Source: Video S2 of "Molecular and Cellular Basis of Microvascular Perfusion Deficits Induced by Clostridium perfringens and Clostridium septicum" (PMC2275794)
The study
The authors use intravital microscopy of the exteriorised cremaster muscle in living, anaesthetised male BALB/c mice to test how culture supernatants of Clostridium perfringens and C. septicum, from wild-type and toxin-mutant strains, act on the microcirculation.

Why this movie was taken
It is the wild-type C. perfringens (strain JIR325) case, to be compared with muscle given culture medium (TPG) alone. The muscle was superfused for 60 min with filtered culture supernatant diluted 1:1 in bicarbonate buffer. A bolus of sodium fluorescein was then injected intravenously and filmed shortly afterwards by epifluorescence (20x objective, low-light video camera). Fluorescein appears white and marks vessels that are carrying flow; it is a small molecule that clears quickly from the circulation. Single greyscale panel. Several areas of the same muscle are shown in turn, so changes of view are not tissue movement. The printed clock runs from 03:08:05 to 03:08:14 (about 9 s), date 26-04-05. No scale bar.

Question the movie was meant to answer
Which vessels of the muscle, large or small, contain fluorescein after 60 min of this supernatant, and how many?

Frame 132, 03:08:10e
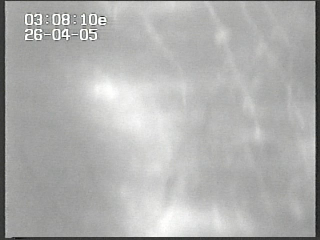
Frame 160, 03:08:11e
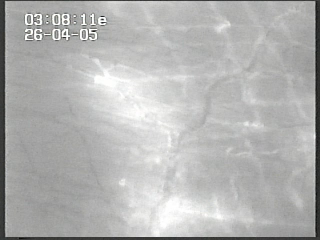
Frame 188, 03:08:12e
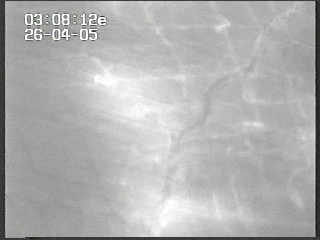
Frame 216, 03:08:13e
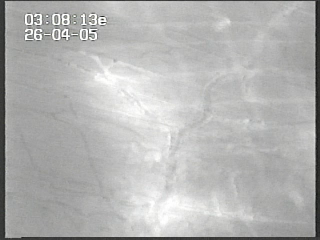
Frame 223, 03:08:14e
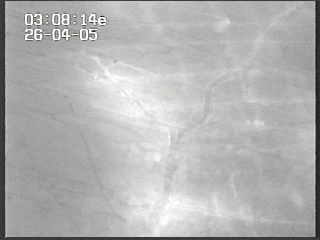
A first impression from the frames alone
The tributary's contents change from coarse clumps to a smooth dark core with bright edges as flow quickens. Around frames 191 and 197 the tributary holds coarse alternating bright and dark clumps. By 203-216, at similar fibre sharpness, it looks more like a continuous dark core with brighter margins. The notes independently record faster venular mottles by 216. Coarse clumps at low speed that smooth at higher speed fit shear-dependent red-cell aggregation, or a passing group of the mobile platelet-neutrophil aggregates reported for alpha-toxin in other work. Motion blur at higher speed could give the same look. A brief slow, clumpy episode would mean venous outflow is itself unsteady.

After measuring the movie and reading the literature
Vein flow sped up; clumps did not vanish
In one toxin-treated mouse muscle, blood in one small draining vein sped up by about half within roughly two seconds, but the clumps in the side branch feeding it showed no measurable loss of contrast or size, so the movie does not show blood cells clumping in slow flow and dispersing in fast flow.

This rests on one muscle, one tributary and one venule. The test that would settle the proposed mechanism, clump size at matched speed in control venules, cannot be run: those venules are filled with dye or show no trackable texture.

The first reader saw coarse clumps in a tributary around frames 191-197 give way to a smooth dark core by 203-216 as flow quickened. I registered the fixed view and measured contents and speed along each vessel.

Part of this is there. The tributary's core becomes darker and more continuous, with its dark fraction rising from 0.72 to 0.84. Artificial blur changes that fraction in the opposite direction, so simple loss of focus does not explain it. Blood in the venule also speeds up: 3 of 3 separate early windows read 3.25-4.25 px per frame and 5 of 5 later ones 5.25-6.25. Most of that step is hidden by a defocus at 178-190, before the texture change.

The link between the two is not supported. Moving clumps keep their contrast (2.21 v 2.14) and length (2.45 v 2.61 px). The test would have detected 3 px of smear but not 2 px, so mild smoothing remains possible. Tributary speed scatters between 5.25 and 8.25 px per frame in seven usable windows of eight without a trend, although pooled values (6.25 then 7.75) allow a rise of about a quarter. The margins look brighter only against the darker core; relative to tissue they dim, which slow focus drift may explain. The core also swings between bright and dark before the event, near 164, 169 and 176.

The simplest reading is that packets of dye-bright and dark blood pass down the tributary while venular flow varies on its own. What the dark blood contains, and why the flow rises, are inferred. One TPG control capillary also changes speed about threefold in two seconds, published vasomotion makes muscle capillary flow intermittent at slower rhythms, and the authors mention inconsistent, pulsatile arteriolar flow at 30 min. Against an upstream cause, no arteriole could be measured and no other vessel in this field clearly sped up.

The source paper's six figures plot capillary density or cell death, and its text says obvious aggregates were not observed. Red-cell aggregation in cremaster venules and toxin-induced aggregates are known, but nothing here demonstrates either. What remains is one modest venular speed-up.

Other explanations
1. Shear-dependent red-cell aggregation. For: venule is faster, tributary core smoother; a tributary rise of up to 25% and smearing of 2 px or less are not excluded. Against: clump contrast and length did not fall; the speed step mostly precedes the texture change. About 6%.
2. Passing platelet-neutrophil aggregates. For: mobile aggregates reported for alpha-toxin (review); depletion of either cell type protects perfusion. Against: packets recur from 157 on; authors report no obvious aggregates. No cell label, so untested. About 7%.
3. Focus or depth change. For: strong defocus at 178-190; sharpness 3.56 to 3.42 between windows; static pattern correlation falls to about 0.82 at the left; blurring dims the margins as seen late. Against: blurring the early frames lowers dark fraction (0.72 to 0.61 at matched or greater blur) and core contrast, opposite to what is seen, and venular speed stays 3.75 v 5-6 at blur up to 1.2 px; sharpness matches across the step. In-plane blur does not mimic sampling a different depth: off-axis late speeds exceed the early axial speed at most but not all positions, and at offsets of 4-5 px in 213-223 they fall to 0.25-3.75 with correlations of 0.07-0.17. About 20% for the margins, 15% for the whole speed step.
4. Motion blur in the tributary. Only if its speed rose, which was not shown. About 7%.
5. Camera gain or saturation. Background flickers and 8-86 box pixels reach 253 or more; affects brightness of margins, not moving stripes. Contributor about 20%.

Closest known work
Nearest: PMC6345695 (opened), hamster skeletal muscle; arteriolar vasomotion makes capillary flow intermittent (0.05-0.25 Hz). Same: unsteady muscle microvascular supply. Differs: arterioles and capillaries, no toxin, slower. Left as new: one venule speeding up over about 2 s in toxin-treated muscle.
PMC4605724 (opened): rat cremaster; induced red-cell aggregation lowers venular flow, more at low pressure. Same vessel class and proposed mechanism; no clump-to-smooth event.
PMC10641792 (opened): its discussion cites mobile alpha-toxin aggregates (Alape-Giron 2000, Bryant 2000; originals not opened). Differs: aggregates grow to occlusion.
PMC8087980 (opened): rat muscle, about 85% of capillaries with continuous flow; no venular data.
PMC2275794 (source, opened): pulsatile arteriolar flow at 30 min; no obvious aggregates.

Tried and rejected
Went against or failed to help my reading: pooled and overlapping tributary speeds hint at a rise (6.25 to 7.75); one of 8 separate tributary windows failed (0.5 px/frame) and the 203-216 bootstrap was too wide (-10 to 8.5); smearing of 2 px would be missed; no other vessel in the field confirms a general speed-up; outer venule offsets in 213-223 do not stay fast. Speeds during defocus lock to 0 and were dropped. TPG matched-speed test impossible: S1 venules are below the shuffled level or lock to zero, S3 gives mainly static pattern. Many S1 capillary windows after frame 207 also lock to zero. Fields could not be separated in the 240-line file (inference). No scale bar, so px/frame only.

